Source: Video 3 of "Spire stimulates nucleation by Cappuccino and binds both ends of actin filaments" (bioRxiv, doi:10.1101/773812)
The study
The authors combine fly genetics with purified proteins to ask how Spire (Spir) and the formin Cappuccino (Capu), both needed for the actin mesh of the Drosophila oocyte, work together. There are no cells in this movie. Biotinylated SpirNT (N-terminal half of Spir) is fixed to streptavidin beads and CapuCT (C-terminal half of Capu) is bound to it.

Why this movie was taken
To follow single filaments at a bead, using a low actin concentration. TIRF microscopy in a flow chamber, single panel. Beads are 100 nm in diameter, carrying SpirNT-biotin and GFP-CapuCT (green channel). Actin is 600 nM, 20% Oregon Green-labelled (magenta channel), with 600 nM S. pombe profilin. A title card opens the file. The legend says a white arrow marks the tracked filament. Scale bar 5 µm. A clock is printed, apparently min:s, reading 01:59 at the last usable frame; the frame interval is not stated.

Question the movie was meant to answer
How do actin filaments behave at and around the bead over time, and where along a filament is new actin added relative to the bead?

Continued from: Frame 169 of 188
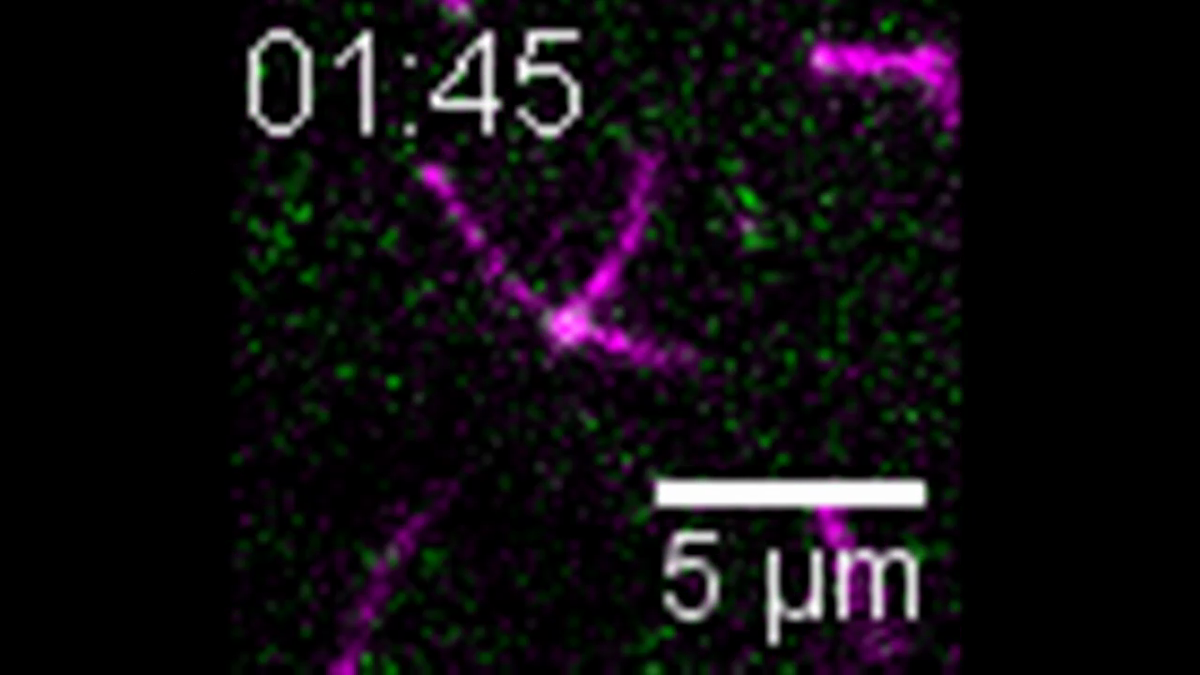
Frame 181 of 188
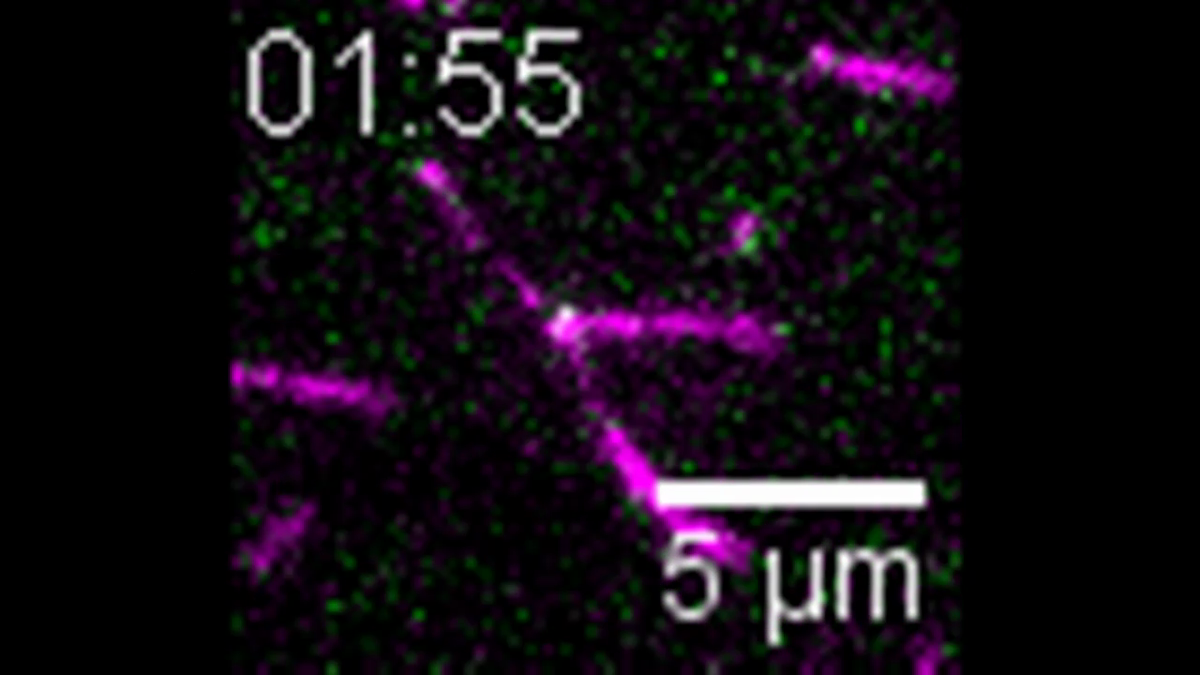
The bead still holds all three actin filaments, and its two free ones are growing. The longer reads about 5.2 µm at 01:47, so its drop at 01:45 was a swing out of the TIRF field, not breakage. It reaches about 5.7 µm by 01:55, from 4.9-5.2 µm at 01:35, again near 2-2.5 µm per minute. The third, about 3.5 µm until 01:43, now reads 3.9-4.0 µm and has stayed attached for 18 s. The two overlap at 01:52-01:54 but part by 01:55, against stable bundling.

The pinned filament remains about 3.75 µm and is now nearly straight, so growth is missing only where the far tip is held.

The longer filament's dim inner stretch again ends sharply about 2.1-2.3 µm from the bead at 01:49 and 01:55, where it ended at 00:41, although the filament has roughly doubled in length since then. Growth at the bead would have carried that step out by almost 3 µm. Subunits have therefore probably been added at the far tip. Filament height is a weaker explanation, because the step survives many swings and the third filament on the same bead lacks it. A CapuCT speck by the third filament's tip at 01:55 is indistinguishable from background, so CapuCT at the growing tip is unproven.

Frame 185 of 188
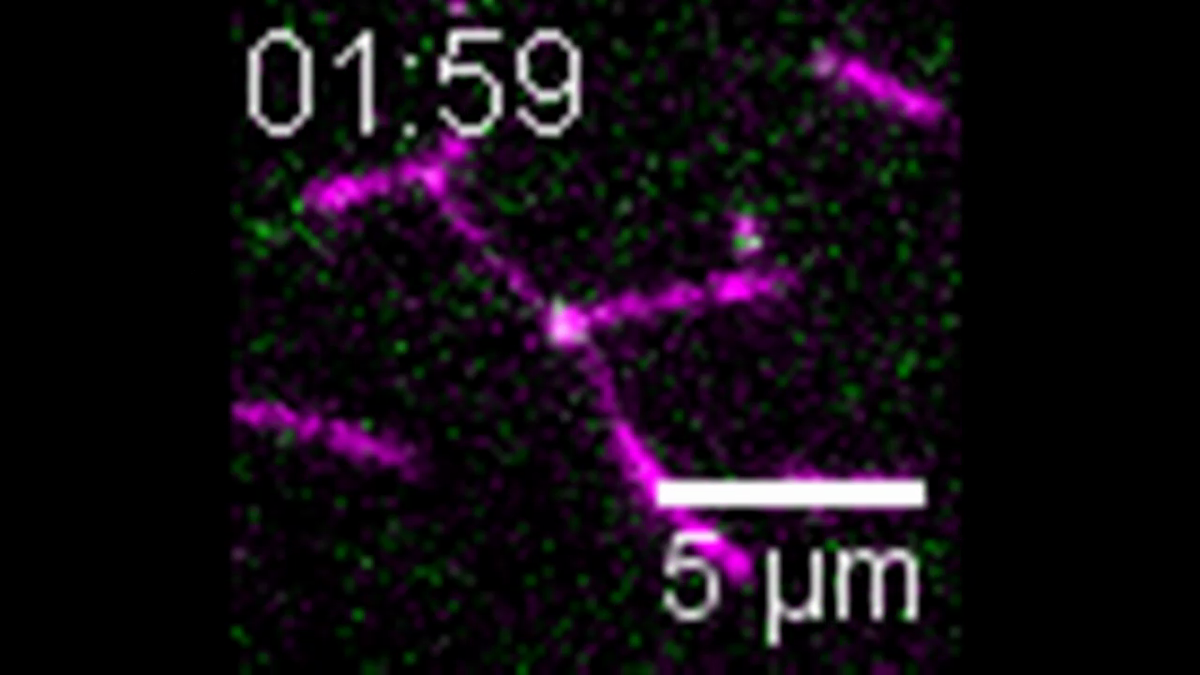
The bead still holds all three actin filaments, and two signs now agree on where subunits enter. The longest filament's brightness step is still only about 2.2 µm from the bead, although the tip has moved out to about 5.7-5.8 µm, just over 2 µm per minute since the start. New length therefore lies beyond the step, toward the far tip. The pinned filament supports this: it has stayed near 3.7-3.8 µm and almost straight since about 01:01, although roughly 2 µm of growth was expected. A filament this long buckles under only about 0.03 pN, far too little to stall assembly, so addition at a bead-held barbed end should have made a large bow. Growth at far tips, blocked where this tip is stuck, fits both. An inactive bead-end formin could explain the pinned filament alone, but not the stationary step on its growing neighbour.

The third bends at 01:57, straightens, and reads about 4.3 µm. The CapuCT speck beside its tip is gone, so it was probably background.

A segment about 3 µm long suddenly crosses the pinned tip, probably a drifting filament rather than a branch. Retention at the bead is clear; that the free ends are barbed ends is inferred from growth in profilin-actin rather than labelled.

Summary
SpirNT on the bead, with bound GFP-CapuCT, keeps one end of several actin filaments while their free parts pivot and lengthen. At 00:01 the bead already carried two short filaments, so nucleation was not captured. Both reached 3.0-3.2 µm by 00:49, roughly 2-2.5 µm per minute. They bent sharply and independently at the bead, which fits two flexibly tethered filaments rather than one held by its side.

From about 01:01 one filament's far tip stayed on a surface spot that had carried CapuCT and actin since the start. That filament remained near 3.7-3.8 µm without accumulating slack, while its free partner reached about 5.7 µm by 01:59. Along the partner, a step from dim inner to bright outer actin stayed 2.0-2.3 µm from the bead in most frames from 00:33 on. A third filament was seen at the bead at 01:24 (about 2.6 µm) and 01:29 (about 3 µm), then steadily from 01:37 (about 3.5 µm), ending near 4.3 µm. Other filaments drifted through without lasting capture, and overlaps lasted only seconds. CapuCT signal at the bead persisted, fading gradually like the other CapuCT spots, as bleaching would; no convincing CapuCT appeared at moving tips.

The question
The movie largely answers this. The bead retains filaments by or near one end while they pivot and lengthen (00:01-00:49, then to 01:59). New actin is added away from the bead: the growing filament's brightness step kept its distance from the bead while the tip moved out by about 3 µm (compare 00:41, 01:19, 01:49 and 01:59). Growth at the bead would have displaced the step by the same amount. Readings scattered to 2.4-2.8 µm around 01:24-01:35, when the filament was blurred or overlapped, but the step returned to about 2.2 µm. The pinned filament (01:01-01:59) agrees: it should have bowed strongly if subunits entered at the bead, yet stayed nearly straight. Growing barbed ends pointing outward, with pointed ends retained, therefore fit best. Polarity is not labelled. A height effect on the step is possible but unlikely, because it survived many swings and the third filament on the same bead lacked it.

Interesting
1. Bead-bound filaments grew about twice as fast as expected for free barbed ends at 600 nM actin. Capu may have left the bead on barbed ends and sped profilin-actin addition. However, filaments on the same kind of bead without profilin, in the companion movie, lengthened at a broadly similar 2-3 µm per minute, so profilin-fed growth is not needed to explain the speed. Confidence in Capu at the tips is low. Bead-free filaments in the same chamber and single-molecule CapuCT imaging would test this.

2. One filament stopped lengthening once its far tip was held. The spot may be a second SpirNT-CapuCT bead whose Spir capped the barbed end; Spire's N-terminal half blocks barbed-end growth from profilin-actin in other work (PMC3934834), whereas a processive formin would let growth continue. Nonspecific sticking could look similar. The stall is fairly secure, its cause is not. Two-colour actin pulses and surfaces with Spir alone, Capu alone or neither would separate these.

3. The third filament's successive lengths at the bead (01:24, 01:29, 01:37 and later) lie on one growth line. It was probably held and growing throughout, hidden out of the TIRF field or beside its neighbour when not seen, rather than captured at 01:37. Capture of an existing filament remains possible. Imaging deeper than the TIRF field, or adding prelabelled, polarity-marked filaments to beads with SpirNT alone, would test this.

